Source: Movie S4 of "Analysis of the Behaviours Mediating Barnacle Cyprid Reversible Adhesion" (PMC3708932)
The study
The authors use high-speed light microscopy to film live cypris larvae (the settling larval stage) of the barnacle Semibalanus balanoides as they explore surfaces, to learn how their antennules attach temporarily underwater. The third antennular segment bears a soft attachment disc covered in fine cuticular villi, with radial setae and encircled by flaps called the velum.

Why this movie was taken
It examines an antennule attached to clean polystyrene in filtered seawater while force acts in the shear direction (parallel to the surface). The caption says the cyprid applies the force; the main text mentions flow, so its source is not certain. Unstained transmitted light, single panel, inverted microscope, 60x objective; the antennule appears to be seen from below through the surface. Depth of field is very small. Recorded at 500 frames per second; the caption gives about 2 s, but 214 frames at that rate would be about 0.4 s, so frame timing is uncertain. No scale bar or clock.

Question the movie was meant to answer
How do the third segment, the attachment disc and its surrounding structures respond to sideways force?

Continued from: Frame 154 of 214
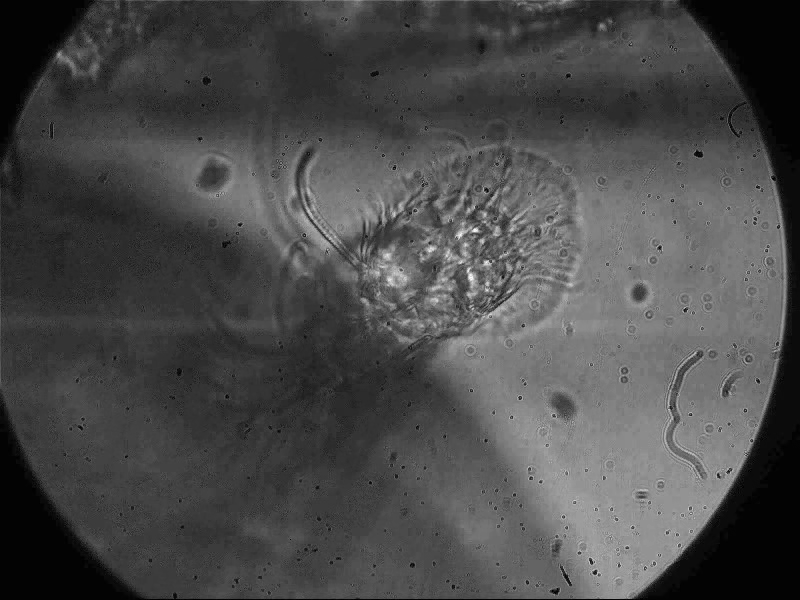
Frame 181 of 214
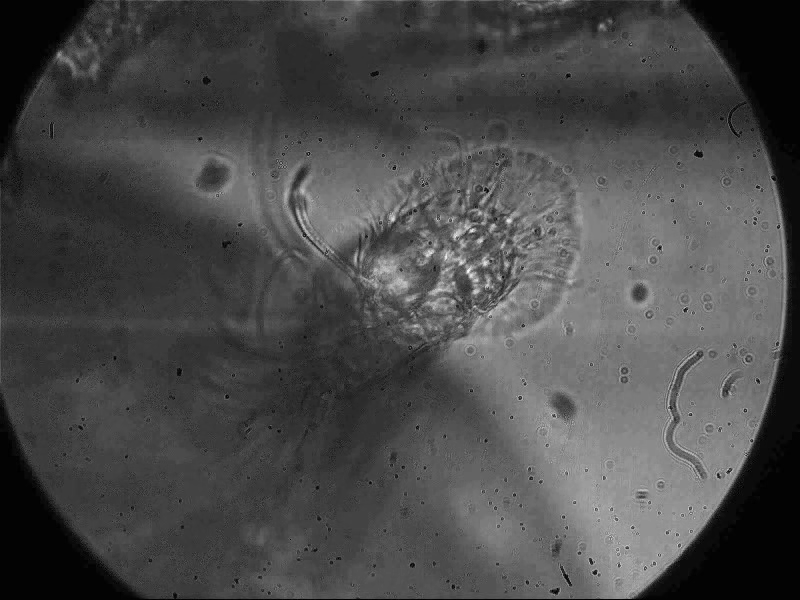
The third segment now seems to be rolling about its long axis rather than simply lifting further, and the attachment disc still holds. On the side opposite the long seta, the strut or segment edge, reduced to a short dark piece before, sharpens and lengthens toward the limb. Over the same interval the long seta bends more sharply and its tip blurs. One flank entering the focal plane as the other side's seta leaves it fits roll better than uniform lift, though the seta could be bending by itself.

A slower pull accompanies this, running bodyward and partly back across the limb away from the long-seta side: the long seta's base moves about 4–5% of the disc's length this way and the blurred curved outlines behind the disc also shift bodyward, while the distal velum stays where the previous pull left it. Radial lines on the distal side and long-seta flank become more exposed, and the villous mottling rearranges into a darker central patch. Soft cuticle is probably taking up both shear and twist, which would spare the contact edge. I see no slip or peeling.

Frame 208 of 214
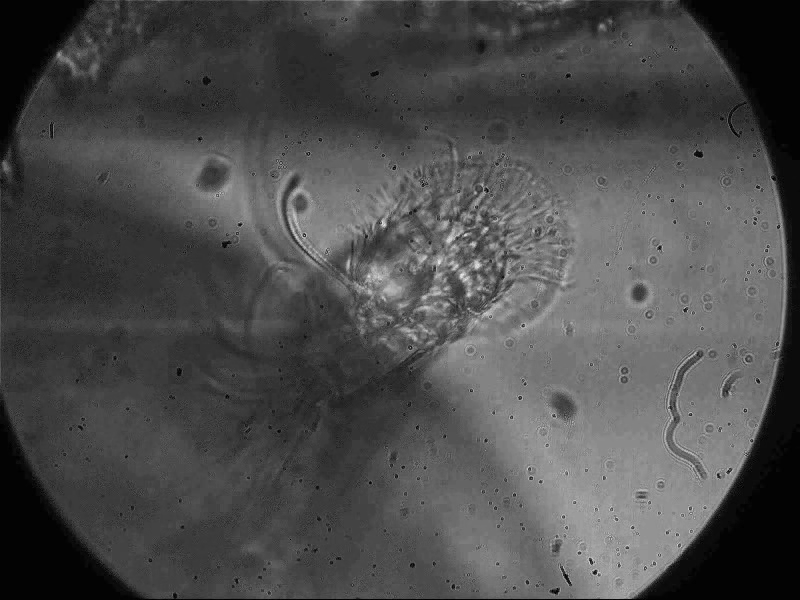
The hold at the disc's outer margin is starting to yield: the distal velum draws bodyward and inward. It creeps only slightly at first, then from about frame 203 retreats steadily, most on the long-seta side, where its thin outline fades and spoke-like rim hairs stand out separately. The velum is probably being pulled in or lifted as strain reaches the edge, which could be early peeling or local slip. The villous face stays sharp but now moves as well: over the last dozen frames it and the segment above shift bodyward by about 3% of the disc's length, much like the margin. The edge no longer lags behind the centre, so the yielding may already reach beyond the rim.

The load builds behind it: the long seta moves bodyward, clearing a fixed mark beside its tip, and the blurred limb outlines follow. The strut opposite the long seta lengthens and sharpens, and lines near the fourth segment reappear, suggesting that this flank of the third segment is rolling or dipping back toward the plastic. Whether the larva is beginning to release or is being overpulled cannot be told yet.

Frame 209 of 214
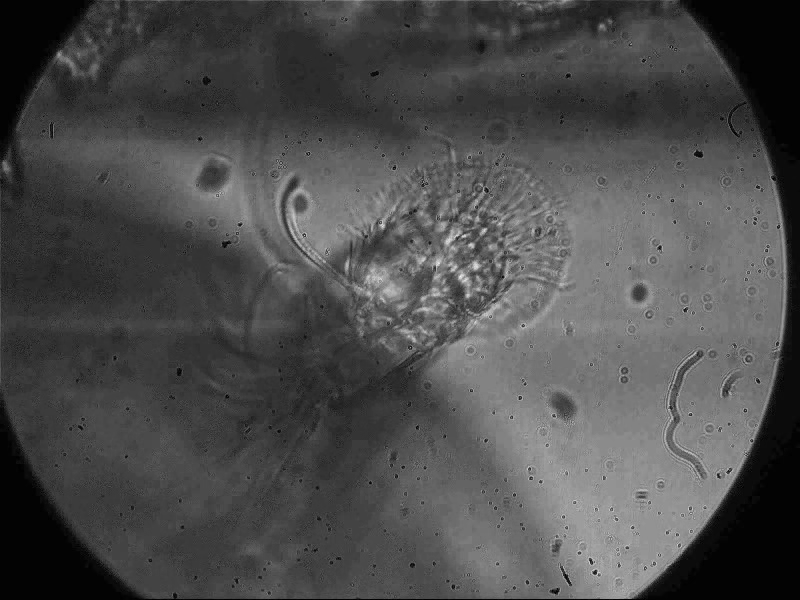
The hold at the disc's distal margin keeps yielding, within a single frame. The velum draws in by about another 1% of the disc's length, its thin outline faint on the long-seta side, and the spoke-like rim hairs soften along the distal and long-seta edges. The segment, the long seta's base and the villous face also move bodyward, by about half as much and at the same steady pace as in the frames just before. The pull on the segment is therefore continuing while the edge gives way slightly faster.

An edge that leads the rest suggests stretched velum and soft cuticle recoiling or lifting as their contact fails, as in early peeling. Because the whole visible pad is now creeping the same way, some sliding cannot be ruled out. The villous face is still in focus, but focus alone cannot prove that it remains attached. Active release and overpulling both remain possible.

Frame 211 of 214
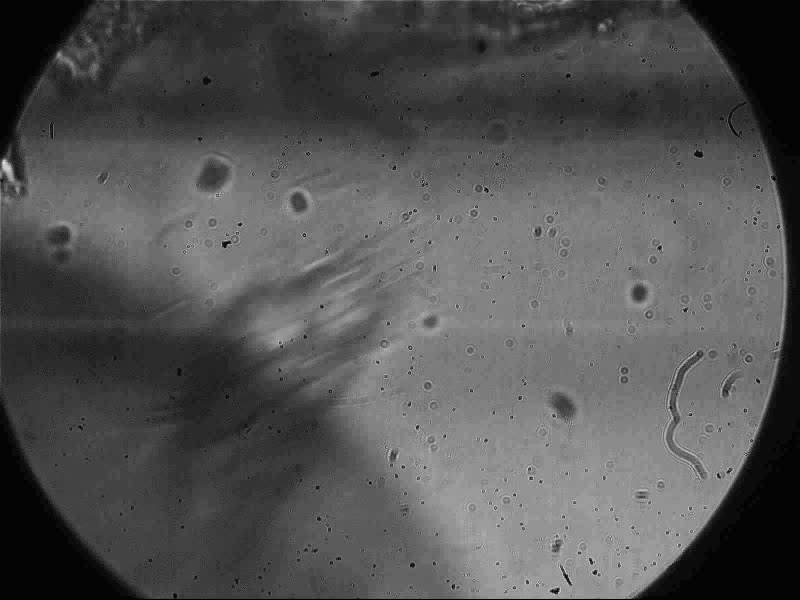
The antennule loses its hold: the whole attachment disc breaks free and snaps bodyward, along the line of the late pull, by about half its own length within two frames. First the villous face smears into streaks while faint traces of the velum and long seta remain near their old positions. Then the streaked pad moves off at about ten times that first speed, leaving its contact area bare. The streaks are motion blur, so the order in which its edges parted is hidden. This fits the marginal yielding just before, but cannot confirm that peeling spread across the pad.

The abruptness suggests that tension stored in stretched soft cuticle and the limb was released once the remaining contact failed. The body's shadow retreats as well, so continued pulling or drag probably adds to the recoil. In the same study's side view of an ordinary step, the disc instead peels gradually from one edge over about 40 frames. Overpulling now seems likelier than such a controlled step, although active release remains possible. No residue is evident on the plastic, but a thin secretion footprint could be invisible without staining.

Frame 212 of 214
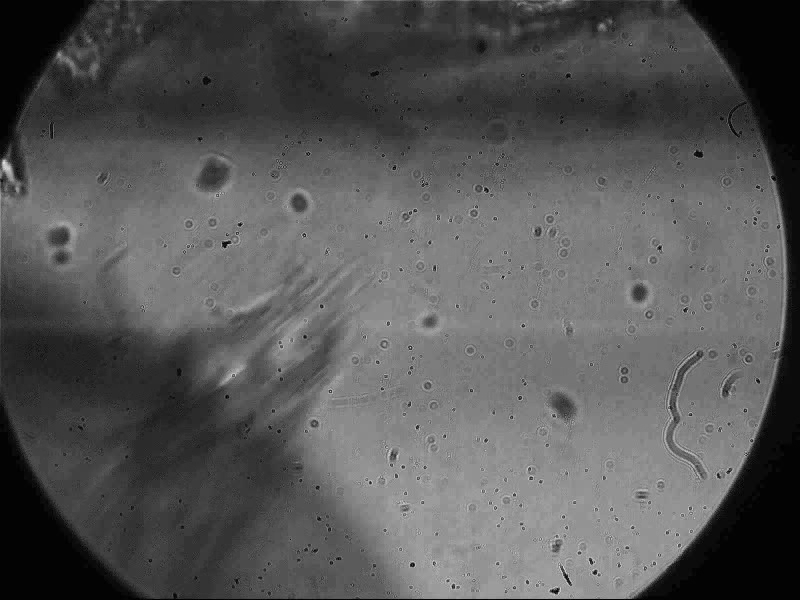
The freed antennule keeps recoiling toward the body, and the attachment disc makes no visible new hold. The disc's bright centre, the edge of the body's shadow and a short blurred piece, probably the long seta's tip, all move bodyward by broadly similar amounts in one frame. The third segment is therefore now being carried mainly as a unit with the limb, unlike before release, when the segment moved and the distal edge stayed almost put.

The disc covers about a quarter of its length in this frame, against nearly half in the one before, so the first snap is slowing as stored tension runs down. Its path also turns, away from the long-seta side. Trailing rim setae or velum could add to the streaking. The shadow's retreat suggests the limb or body is still moving away, whether by the larva's pull or drag. More of the former contact area is bare, with no obvious residue.

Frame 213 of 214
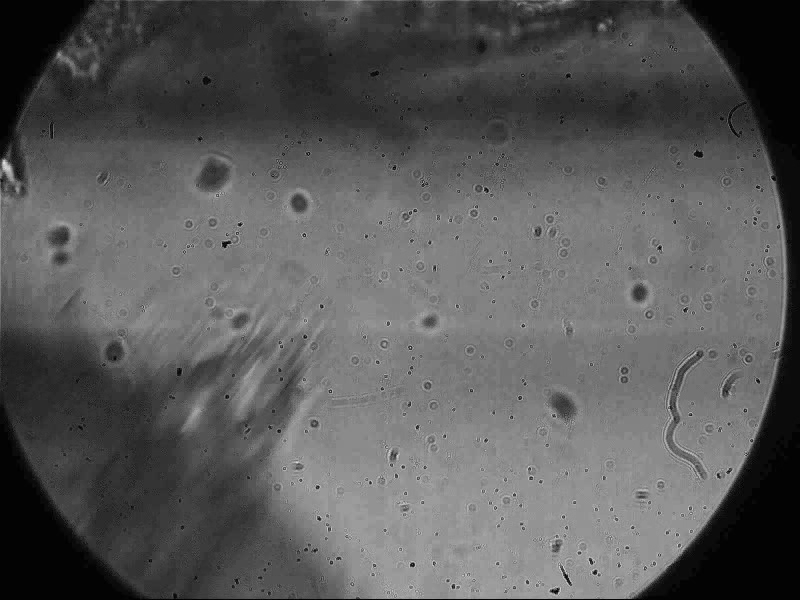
The freed antennule keeps travelling toward the body, and the attachment disc still makes no new hold. The two bright patches of the disc region, the short piece that is probably the long seta's tip and the edge of the body's shadow all shift together by a similar distance. The third segment and limb are therefore being carried as one unit, with little sign of further relaxation within the pad.

This step is as long as the last, about a quarter of the disc's length, so the slowing after the first snap has levelled off into steady travel. At this small size, water should quickly damp a purely elastic snap. Sustained motion of limb and shadow therefore probably also reflects withdrawal by the larva or drag on its body. The path keeps turning away from the long-seta side. The oblique streaks are mostly motion blur, perhaps with trailing setae or velum. The bared plastic shows no obvious residue, though unstained secretion could go unseen.

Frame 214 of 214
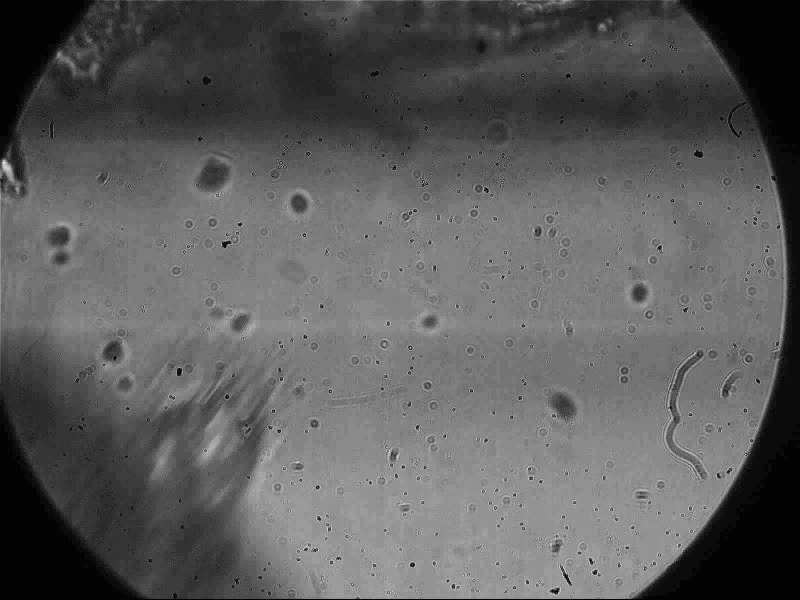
The freed antennule is still being carried toward the body as the movie ends, and the attachment disc makes no new hold. The two bright patches of the disc region move together by more than their own width in one frame and keep their spacing, and the shadow's edge retreats with them. The third segment therefore still travels as a unit with the limb. Streaks lie along the path of travel, so they are mostly motion blur; finer lines trailing from the distal side are probably rim setae or velum swept back by the water. With no clear slowing, withdrawal or drag on the larva again seems likelier than elastic recoil alone.

Over the whole movie, the segment tilted and rolled and soft cuticle apparently stretched while the disc held. The velum's margin then yielded just before abrupt release. The bared plastic shows no obvious residue. Whether the larva or the flow supplied the final pull remains unresolved.

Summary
A cyprid grips plastic with a soft, villous attachment disc on its antennule's third segment, apparently letting the limb move without immediately breaking contact. Times assume 500 frames per second; if the clip spans 2 s, they are about five times longer. A brief tug (frames 17–24) shifted the segment and partly relaxed. By frame 78 (0.15 s) the segment was drawn obliquely, partly bodyward and partly away from the long-seta side; it probably then tilted flatter while drifting sideways (frames 78–102, 0.16–0.20 s). From about frame 109 it swung back toward the long-seta side, and from frame 118 the body moved back over the limb (frames 109–131, 0.22–0.26 s). A pull along the limb followed while the segment's rear probably lifted and rolled (frames 131–181, 0.26–0.36 s). The distal velum crept only about 3% of the disc's length by frame 181, while radial lines lengthened, suggesting stretch or shear of soft cuticle. The velum's margin yielded from about frame 203 (0.41 s), and the disc tore free by frame 211 (0.42 s). The antennule was still travelling bodyward, unattached, at the end (0.43 s).

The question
Partly answered. Under sideways force, the third segment shifts, tilts and probably rolls while the disc stays anchored. The disc's bright centre moves bodyward far more than the distal velum, most clearly from frame 131 to 181 (about 16% of the disc's length from its start, against about 3%), so soft cuticle probably stretches or shears. Hair-like rim structures become more separate, and the long seta moves with the segment and bends. From about frame 203 the velum draws inward, most on the long-seta side, and the visible pad creeps with it, until abrupt release (frames 210–211). The view from below cannot fully separate stretch from tilt, motion blur hides how the contact parted, and neither the force's size nor its source (larva or flow) is known.

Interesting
1. The margin farthest from the body began to draw in about six frames before the whole disc released. Failure may start at that edge, with the velum acting as a seal or peel-stop. In the same study's side view of a normal step, peeling also starts at the edge far from the limb, but takes about 40 frames. Moderately sure of the order, unsure of the mechanism, because the pad was creeping too. Test: faster filming with interference reflection to map contact, on intact and velum-damaged discs.

2. The segment's rear apparently lifted without prying up the disc's rear edge, which stayed sharp (frame 154). Soft cuticle may work as a hinge that shields the contact from tilt. Fairly unsure, because focus does not prove contact. Test: simultaneous side and bottom views under controlled pulls, plus stiffness mapping of the cuticle.

3. The probable fourth segment's setae came into the disc's focal plane as the segment tilted (frames 88–102). Load might bring these sensors near the surface, so that pulling also aids inspection. Confident that they sharpened, speculative about function. Test: three-dimensional tracking of the setae during exploration, and ablating them to see whether stepping or settlement changes.

